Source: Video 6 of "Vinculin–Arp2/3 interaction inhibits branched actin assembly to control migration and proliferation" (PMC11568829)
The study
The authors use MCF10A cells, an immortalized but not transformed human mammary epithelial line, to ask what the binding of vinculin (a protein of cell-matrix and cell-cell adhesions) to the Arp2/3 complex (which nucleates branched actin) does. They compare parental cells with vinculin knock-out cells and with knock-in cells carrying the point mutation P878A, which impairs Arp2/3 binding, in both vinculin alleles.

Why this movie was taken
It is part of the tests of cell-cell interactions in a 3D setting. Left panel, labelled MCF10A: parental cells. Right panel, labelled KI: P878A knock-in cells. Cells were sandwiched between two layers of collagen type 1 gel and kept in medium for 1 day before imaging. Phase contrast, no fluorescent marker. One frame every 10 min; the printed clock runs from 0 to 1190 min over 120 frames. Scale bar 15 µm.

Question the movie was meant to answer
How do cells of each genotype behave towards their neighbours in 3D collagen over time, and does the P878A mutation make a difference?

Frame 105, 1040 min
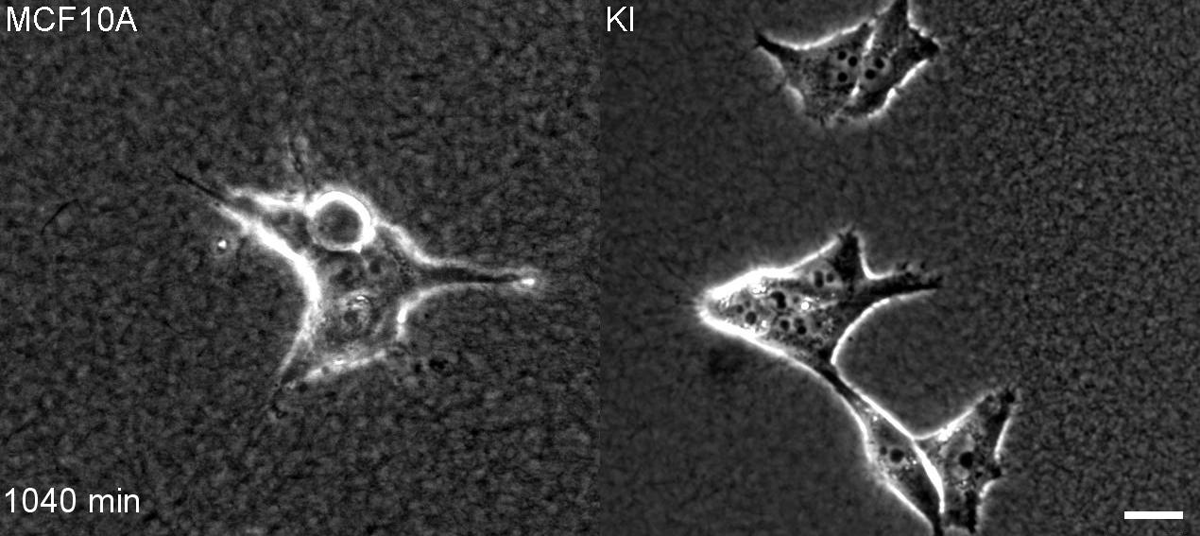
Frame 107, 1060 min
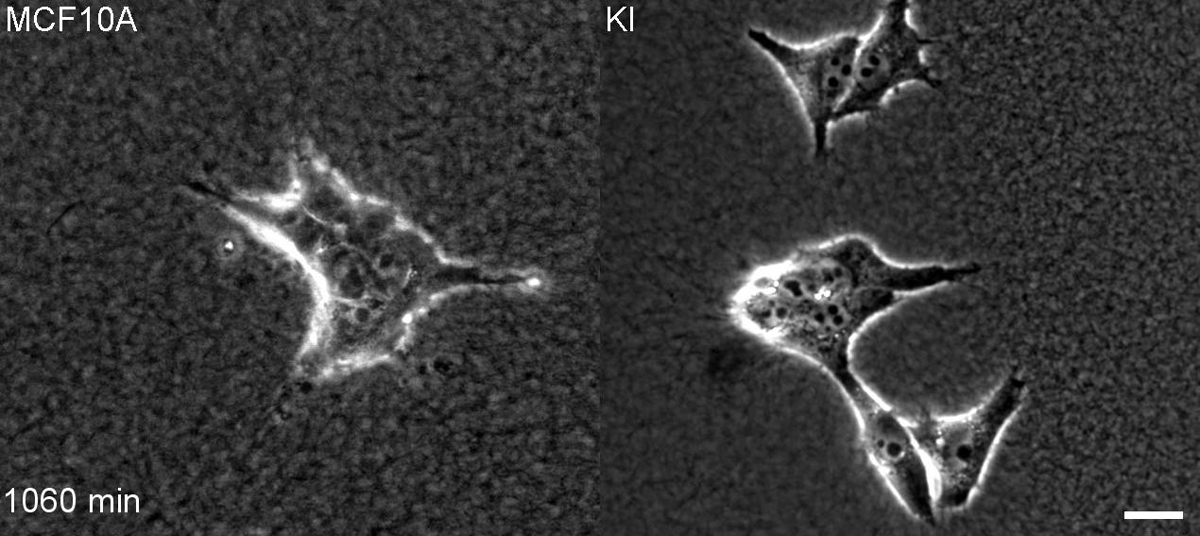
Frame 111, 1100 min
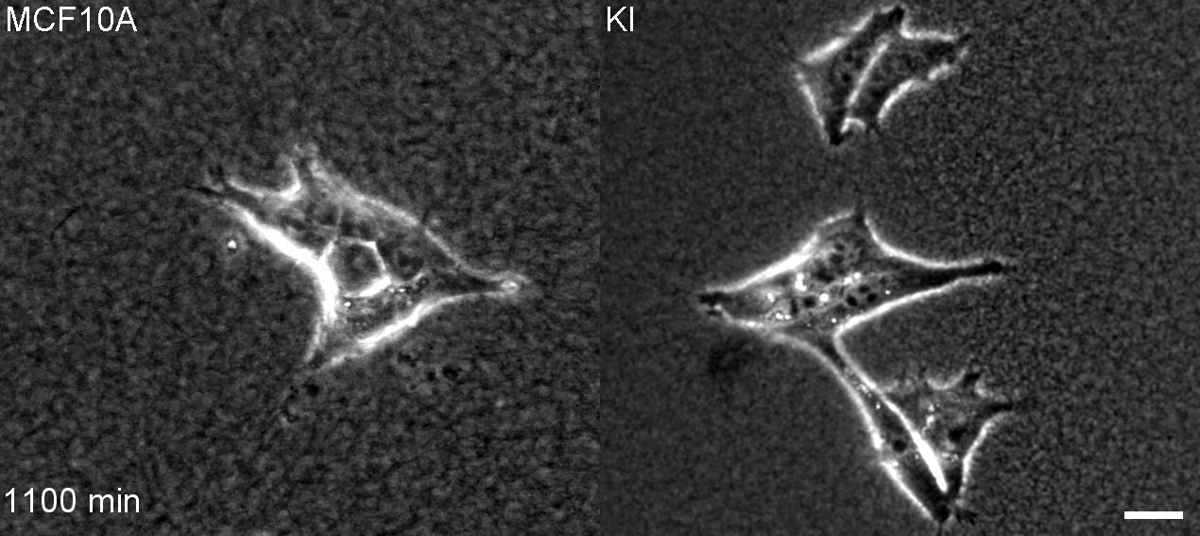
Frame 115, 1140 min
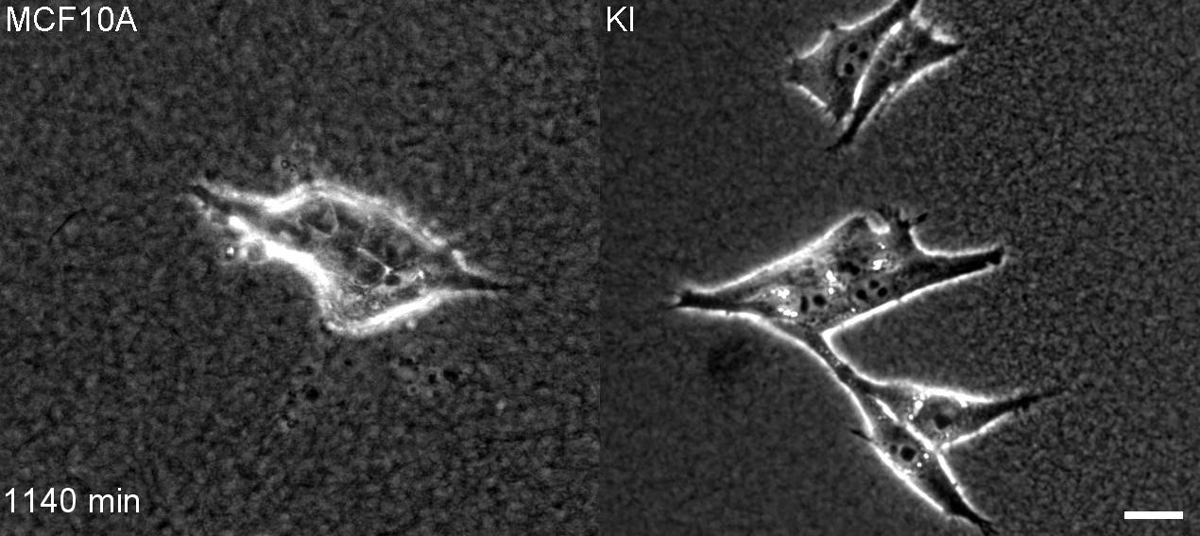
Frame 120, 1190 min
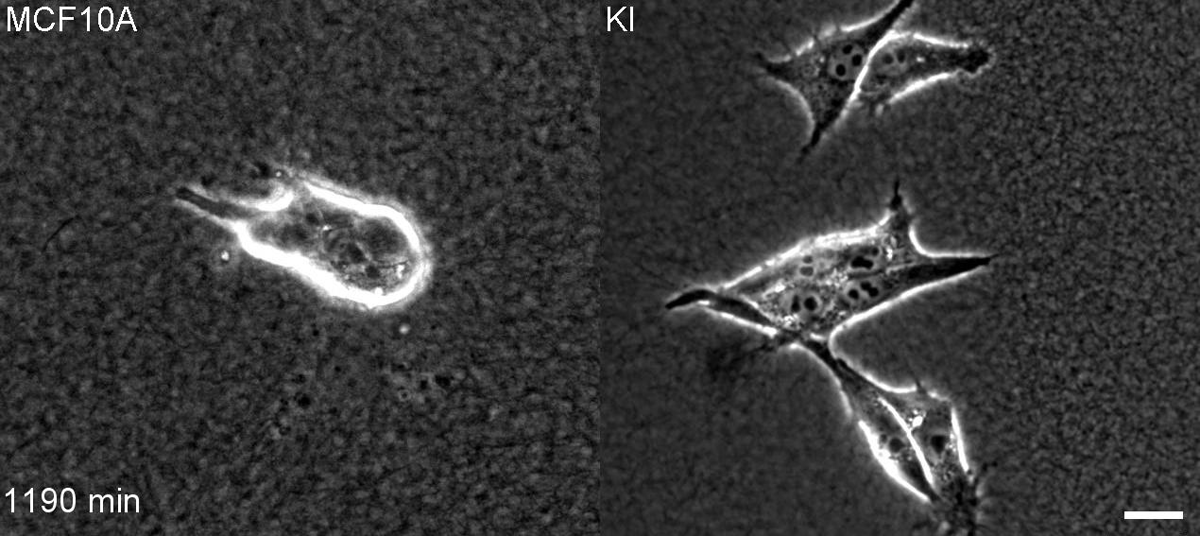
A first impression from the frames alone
Two divisions inside the parental group are followed by collapse of anchors and whole-group compaction. Frames: the group holds several long anchors for hundreds of minutes. Cells then round and divide at 1040-1050 and 1110-1120 min. The upper corner goes as the first cell rounds, the lower lobe is drawn in by 1140, and the right-hand anchor and corner are lost by 1170-1180, leaving a smooth, bright, rounded body with grips only on the opposite side. Established: mitotic cells round up and largely disassemble focal adhesions. Inference: divisions may redistribute load so that the remaining anchors fail in sequence, or cell number may pass a point where cohesion exceeds matrix grip, a possible step from spread sheet to compact 3D cluster. Earlier divisions at 170-230 min did not cause collapse, so group size or matrix remodelling may matter.

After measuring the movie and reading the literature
Cell group tightens, starting before two late divisions
One small group of normal breast cells in collagen pulled in its long arms and became a smooth compact body; it began pulling in before its two late cell divisions, but most of the shrinkage came after them, so divisions did not start it and may or may not have sped it up.

What could not be tested comes first: this is one parental group, without markers or perturbation, and the movie stops at its most compact point. Cause is therefore open.

Biology: a cohesive group of MCF10A cells holds itself out in collagen on long arms, draws them in and ends as a smooth body. The first reader saw two late divisions and proposed that they made the anchors fail. The divisions and the endpoint are real. One cell rounds at 1030 and divides at 1050 min; another is round by 1090-1110 and cleaves at about 1120. Area falls about 35% and convex hull about 55%, beyond drift or saturation.

The proposed order does not hold. Hull peaked at 780 min and 24-30% of its loss came before 1030, in three usable segmentations. The left arm shortened, and the lower anchor receded at about 980 in a cell that did not divide. The corner lost as its neighbour rounded re-formed by 1080.

The evidence against my reading is substantial. Only 12-16% of the area loss came before 1030, and hull loss was about 2.8 times faster afterwards. Both late divisions were followed by shrinkage (hull ratios 0.87, 0.68). Division as an accelerator is therefore not excluded.

Comparisons are few. Six other divisions in this movie, two parental and four mutant, were not followed by lasting collapse. Two groups compacted with no recognisable cleavage and spread again: a mutant pair, hull 20,943 to 11,415 to 20,075 px, and one parental group in Video 5, by eye only because segmentation failed. My first mutant numbers included a dark smudge and were replaced. Most of these comparison units are smaller or mutant, so they show that compaction can occur without division, not how often.

Best explanation (inferred, about 60%): routine cycling and rounding of a cohesive group into a slug, with ordinary mitotic retraction of single cells. That division did not start it is firmer (about 80%). Acceleration by division gets about 20%.

The paper names multicellular slugs and shows a very similar parental body in Fig 5E; Fig S6 shows E-cadherin in 3D without a time course. It counts only junction disassembly. Protrusion withdrawal before division in 3D collagen is known, and compaction of RAS-transformed MCF10A islands did not need proliferation. What is left as new is a timing question on one group; low priority.

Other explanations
1. Division accelerates, but does not start, loss of the remaining anchors (about 20%). For: most area loss and the fastest hull loss follow the late divisions. Against: right tip already receding at 1100 before cleavage B (though that cell was already round), upper corner recovered, lower anchor lost earlier in a non-dividing cell, 6 of 6 other divisions without lasting collapse, n=1.
2. Polarised collective migration with rear retraction (about 10%). For: feet only at upper left; body centroid (350,257) at 1100 to (325,237) at 1190. Against: small shift, then the movie stops.
3. Cell-number threshold, cohesion over matrix grip (about 5%). For: most cells at the end; E-cadherin is present at parental contacts in 3D (Fig S6a), which permits cohesion but does not test it. Against: onset before cell number rose; a two-cell KI pair compacts. In PMC8514103 more cells in normal MCF10A islands did not markedly shrink area, on a 2D gel.
4. Pre-mitotic (G2) adhesion loss, or another cause (about 5%). G2 loss is established in HeLa/U2OS (PMC6122981); it could make early shrinkage division-linked after all, but not in the lower cell, which did not divide. Untestable without markers.
5. Drift, focus or segmentation artefact for the contraction itself: rejected.
Percentages are judgements.

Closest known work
Nearest: PMC11568829 (source, opened by passages): same cells and gel; the compact parental slug is in Fig 5E. Left over: the time course of one group tightening relative to its divisions.
PMC8514103 (opened by passages): RAS-transformed MCF10A islands go from 2D sheet to compact 3D mass; blocking proliferation did not prevent it. Same kind of transition and cell line; differs by oncogene, 2D gel and large islands.
PMC4872764 (opened by passages): in 3D collagen more than 95% of dividing HT1080 and more than 99% of dividing MDA-MB-231 cells withdraw protrusions before division. Same local corner loss; differs in being single cancer cells.
PMC6122981 (opened by passages): adhesion complexes are lost in G2, before mitotic rounding. Differs in being HeLa/U2OS on 2D.
PMC3972096 (opened by passages): MCF10A in collagen, dynamic protrusions, neighbours joining; no division-linked collapse in the passages read.
PMC7887597 (not opened, abstract opening only): single dividing cells push on collagen.

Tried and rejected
First KI masks included a fixed dark smudge, which inflated the pair's hull loss; those KI numbers are withdrawn and replaced by a check. In a check the printed KI-bottom ratio of 0.57 is an artefact: that unit joins the middle one from 860 min and is then counted as zero, so only values up to 840 are used. In a check the two lowest thresholds (9, 12) took in background and gave meaningless areas; only the 16 and 14 settings are used. Video 5 segmentation failed twice, so Video 5 is by eye. Bright-particle drift tracking locked on to the group edge; two background patches were used instead; the first drift script stopped with an error. The centre cell at 940-980 min keeps a nucleolus and was not counted as a mitosis.

